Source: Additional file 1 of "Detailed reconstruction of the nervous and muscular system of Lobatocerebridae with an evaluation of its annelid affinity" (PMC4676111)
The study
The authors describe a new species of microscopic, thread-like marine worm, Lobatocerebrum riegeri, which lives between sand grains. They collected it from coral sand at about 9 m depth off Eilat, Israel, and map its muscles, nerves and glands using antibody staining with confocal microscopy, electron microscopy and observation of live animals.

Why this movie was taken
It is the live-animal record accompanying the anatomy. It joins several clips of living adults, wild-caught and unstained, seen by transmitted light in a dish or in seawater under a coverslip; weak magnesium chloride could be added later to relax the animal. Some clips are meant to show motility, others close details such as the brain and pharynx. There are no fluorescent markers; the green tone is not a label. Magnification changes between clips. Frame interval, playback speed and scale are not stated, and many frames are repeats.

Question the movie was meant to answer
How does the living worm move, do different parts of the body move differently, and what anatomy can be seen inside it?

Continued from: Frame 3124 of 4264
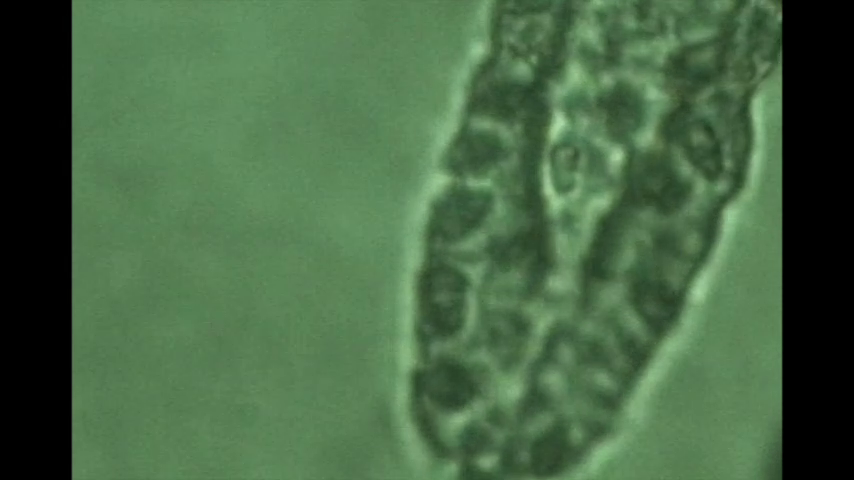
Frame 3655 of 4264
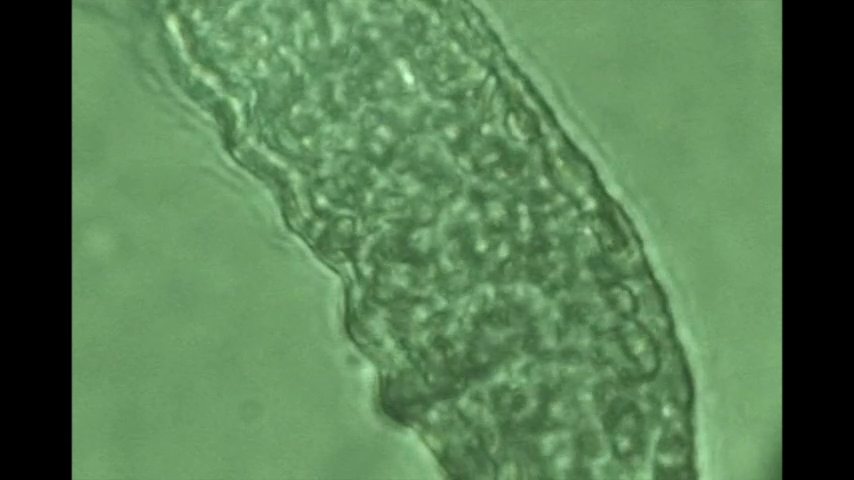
The worm's tail skin folds and smooths again as the view returns forward along the body, and its surface now shows a probable fringe of cilia. The tip's outline is smooth at frame 3213 but finely scalloped along one flank by frame 3301, as expected if longitudinal muscles shorten that side, although focus also changes. From about frame 3297 to 3329 fine oblique hairs stand off that flank, and small tufts project from the skin near frames 3377 to 3393. The authors' caption is "Multiciliated, glandular epidermis". Lines running parallel to the skin may be only focus fringes, but the oblique hairs and tufts are not; their beating cannot be followed.

By frame 3389 the gut runs ahead of the hindgut funnel as a straight, pale channel between nearly parallel dark borders, with rounded, probably glandular cells outside and several small oval bodies within.

The next caption, "Movement of gut content", comes over granular trunk where the gut borders are not distinct. Between frames 3513 and 3521, and again between 3553 and 3561, inner granules and flank cells mostly move together, so I see the body being carried but no separate gut transport. By frame 3655 the trunk is bent: its outer side is smooth, while a deep dark crease cuts across from the wrinkled inner side. This fits local buckling of compressed body wall, not a segment boundary.

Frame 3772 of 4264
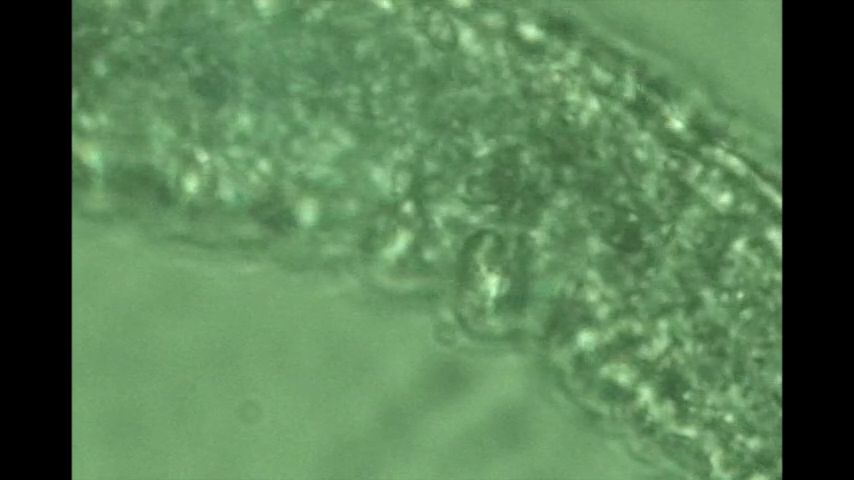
The worm keeps its trunk bent, and its compressed body wall now bulges into rounded lobes rather than only fine wrinkles. The inner side is gently wavy at frame 3713 but carries a row of rounded bulges by frame 3753, as expected if longitudinal muscles shorten there and the soft epidermis and its glands are squeezed outward. The outer side stays smoother, although a notch at frame 3713 shows that it is not taut everywhere. Different trunk regions may be passing through view, so I cannot say that one stretch contracted.

As focus shifts by frame 3772, an oval body with a bright, granular core and dark rim appears at the inner margin. It is probably a gland cell filled with secretory granules, or a fold seen through its depth. The small ring beside it is fixed in the optics, so it is not released secretion.

The trunk leaves view, returns and streaks at frame 3733, but stage movement could explain this, so gliding remains unproven. Gut and cilia are unresolved.

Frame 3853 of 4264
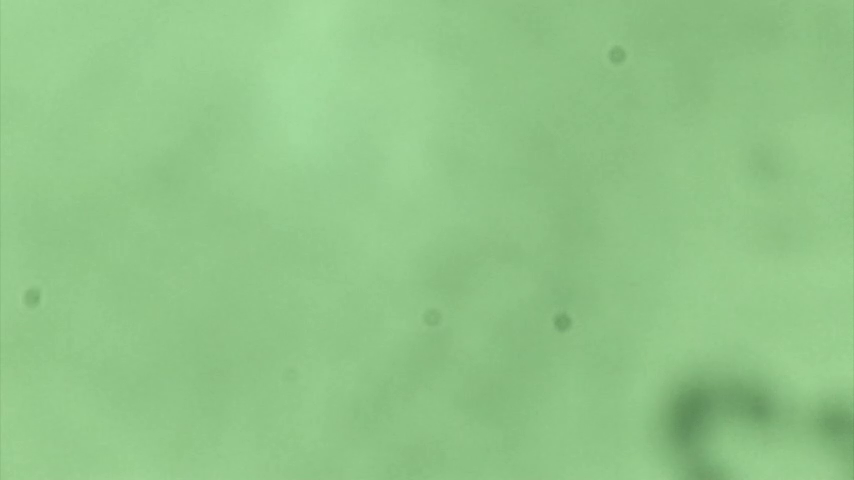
The worm swings its front part to one side and back within a few dozen frames, then leaves the field. A paired collar, a spur on one flank opposite a bulge on the other, marks the same body level from frame 3799 to 3826. Tissue ahead of it arches over by frame 3813 and returns upright by 3826 while tissue behind shifts less. Longitudinal muscles on opposite sides are probably alternating. A tiny bright particle in the water shifts only slightly between frames 3801 and 3809, so the first swing is probably real bending, but the particle has moved farther by 3817 and cannot test the return. The dark specks and blurred object hold the same place whatever passes, so they lie in the optics and cannot show whether the worm withdrew or the stage moved. A defocused arch of body crosses at frame 3849 before the field empties.

The caption is "Brain". At frame 3785 a paler, finer-grained core lies between large dark cells along both flanks, probably epidermal glands squeezed outward in the folds. This resembles the beaded, pale-banded stretch in front of the mouth, so the core could be nervous tissue, but no lobes can be traced. The small rimmed ovals seen by frame 3799 are probably gland contents or vacuoles.

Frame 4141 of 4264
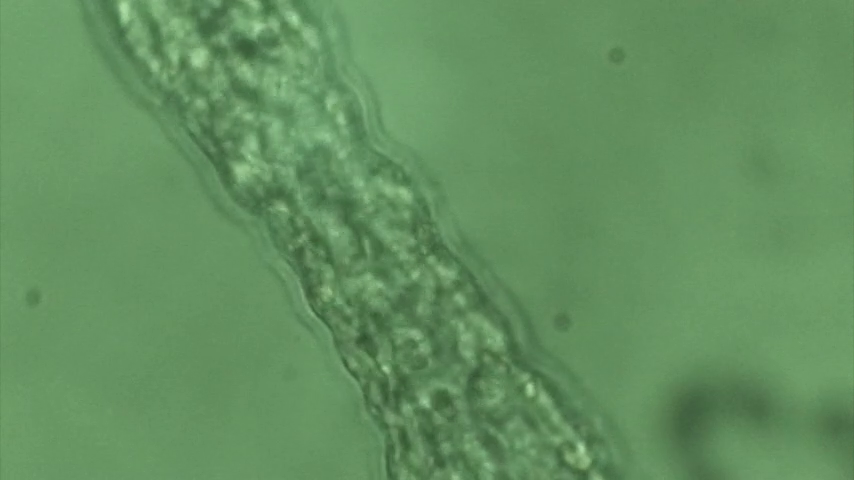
The worm keeps its front flexible and folded while different levels of the body pass through view, and the mouth region probably returns. Two pale, wavy lengthwise lines run beside an oval, faintly striped body ahead of denser granular tissue at frame 3949, and similar lines lie ahead of such tissue again at frame 4093. By about frame 4105 a curved line separates them from the granular tissue. The same sequence, wavy strands, arched lines and granular trunk, followed the captioned mouth opening at lower magnification, so these are real structures and probably the folded walls of mouth and pharynx, though gland necks, muscle or nerve bundles are possible. Their waves suggest slack in a shortened body. Lobes of the brain remain untraceable.

The skin folds deeply at frame 3881: large dark, rounded cells fill ridges along both flanks and one ridge crosses the body, as expected if longitudinal muscles shorten both sides and squeeze glandular epidermis outward. Later, a bent stretch has puckered epidermis on its inner side and a smoother outer side, again fitting one-sided contraction. Small rimmed ovals near the surface are probably gland inclusions. The thin border outside the skin could include cilia or mucus, but shifts with focus.

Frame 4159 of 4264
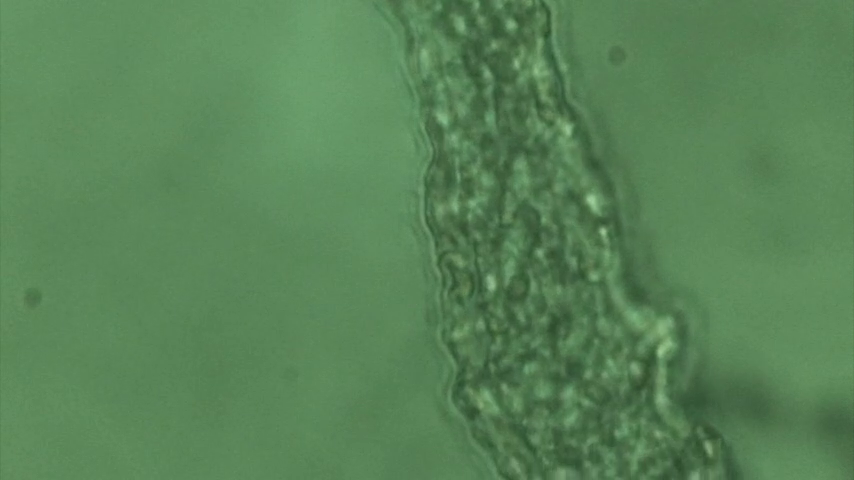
The worm shifts lengthwise while its front part turns to a new angle, and a fuller, folded stretch of body comes into view. From frame 4150 to 4159 a looped inclusion under one flank, a dark-rimmed oval beside it and a lobe on the opposite flank move along together with nearly constant spacing, so this tissue is carried as a unit rather than shortened. Ciliary gliding, muscle acting farther along the body or stage movement could each do this.

The body widens toward the lobe, which faces a shallower notch and swelling, recalling the paired collar at frame 3799. It is probably body wall bunched over shortened longitudinal muscle, though I cannot show that it is the same level or that it formed now.

With focus now deeper or better on one flank, the looped inclusion looks like an epidermal gland cell, and thin dark lengthwise lines beside it may be longitudinal muscle or the base of the epidermis. Brain lobes cannot be traced, and no cilia are resolved in this stretch.

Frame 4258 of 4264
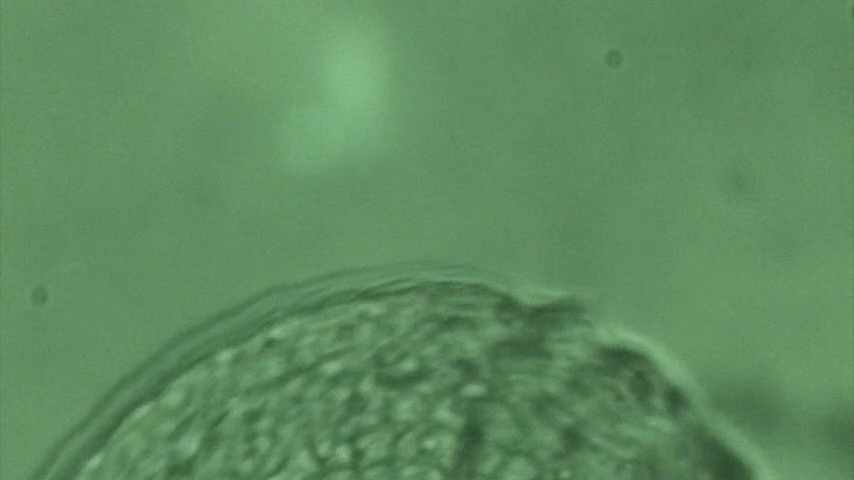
The worm ends the movie with its body strongly arched, its outer wall stretched smooth as the front and trunk keep shifting through view. By frame 4175 the lobe has moved farther lengthwise and a rimmed, probably glandular cell bulges almost opposite it; the body stays broad behind them, supporting a border with shortened, bunched trunk. At frame 4209 wavy strands, a curved line and granular tissue follow one another again, as they do behind the probable mouth.

At frame 4241 both flanks are scalloped, with rounded, probably glandular cells filling several bulges, so longitudinal muscles may be shortening on both sides there. A dark block framed by pale bands lies across the midline, perhaps a skin fold seen face-on, gut contents or folded gut lining. In the arch at frame 4258, fine lines run parallel to the convex skin, as expected of longitudinal muscle or stretched epidermis, while a notch interrupts one flank. The layered clear border could include cilia or mucus, but focus can also produce it.

Different levels are probably being compared, so no single contraction is proved. Overall, regional muscular bending is clear and a probable mouth and ciliated skin can be seen, but ciliary gliding is not shown and brain lobes cannot be traced.

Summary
*Lobatocerebrum riegeri* moves here mainly as a soft muscular thread whose regions bend and change length separately. Longitudinal muscles probably shorten on one side to bend the body and all around to withdraw it, while relaxation, transverse fibres or elastic recoil let it lengthen. The head swept from side to side while the rear kept its hook (frames 19–136). In the next clip the whole worm shortened, then extended beyond its starting length, becoming slimmer and paler (frames 154–685). Its head end reached out by frame 917, shortened slowly from about 977 and sharply between 1001 and 1025, becoming thicker and darker. It partly re-extended, shortened again by about 1153, then lengthened from the head trunkward by frame 1360 and resumed searching. Close views showed epidermis folding on compressed sides and smoothing on stretched ones, with the probable mouth behind the rostrum (frames 1576–2575). The tail contains a gut channel narrowing among rounded, probably glandular cells (frames 3082–3389). Later close views mixed body levels (frames 3655–4258), so their differences do not establish contractions.

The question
The movie answers the question partly. It clearly shows muscular searching, withdrawal and re-extension (frames 19–136, 977–1033, 1177–1360). Regions do act differently: the head sweeps widely and retracts fast, the tail bends and lengthens on its own schedule, and the middle often holds its bend (frames 154–1504). From about frame 289 to 953 a speck in the dish stays put, so these movements are the worm's own, and its outer bend makes little net progress. Ciliary gliding is not shown: probable cilia fringe the tail (frames 3297–3393), but their beating cannot be followed, and most travel in the close views cannot be separated from stage movement. Inside, the hindgut and gut channel are clear (frames 3113, 3389), though separate movement of gut contents is not. The authors' caption "Mouth opening" makes the dark slit among wavy strands probably the mouth (frames 1873–2057). The brain probably lies in the beaded stretch just ahead of it (frames 2225, 3785), but its lobes and the anal opening cannot be traced.

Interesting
First, a collar or shoulder separates slender front from thick trunk (frames 964, 1504, 2008). Before the withdrawal it shifted and smoothed out, so it may be a travelling border of contraction; I am moderately sure. Tracking surface marks and imaging calcium in muscle, if a dye can be loaded, would test this.

Second, the worm behaves like a body of nearly constant volume. Between frames 249 and 1041, in postures that can be traced, its length varied about 1.8-fold, yet outline area squared divided by length, which tracks the volume of a cylinder, stayed within about 6 percent. Shortening one region must therefore thicken it or push fluid and tissue elsewhere, and thin transverse fibres could lengthen it. The constancy is fairly certain in this flat projection; the muscle mechanism is a guess. Recording width and length from two sides, with and without magnesium chloride, could separate passive from active lengthening.

Third, wavy strands flank the probable mouth and lie ahead of granular trunk in a shortened front (frames 2008, 3949, 4093). They may be folded mouth and pharynx lining, or slack gland necks and nerves, able to survive large length changes. Their recurrence is fairly certain, their identity is not. Staining relaxed and contracted worms for tubulin, actin and gland contents would identify them and show whether they straighten.

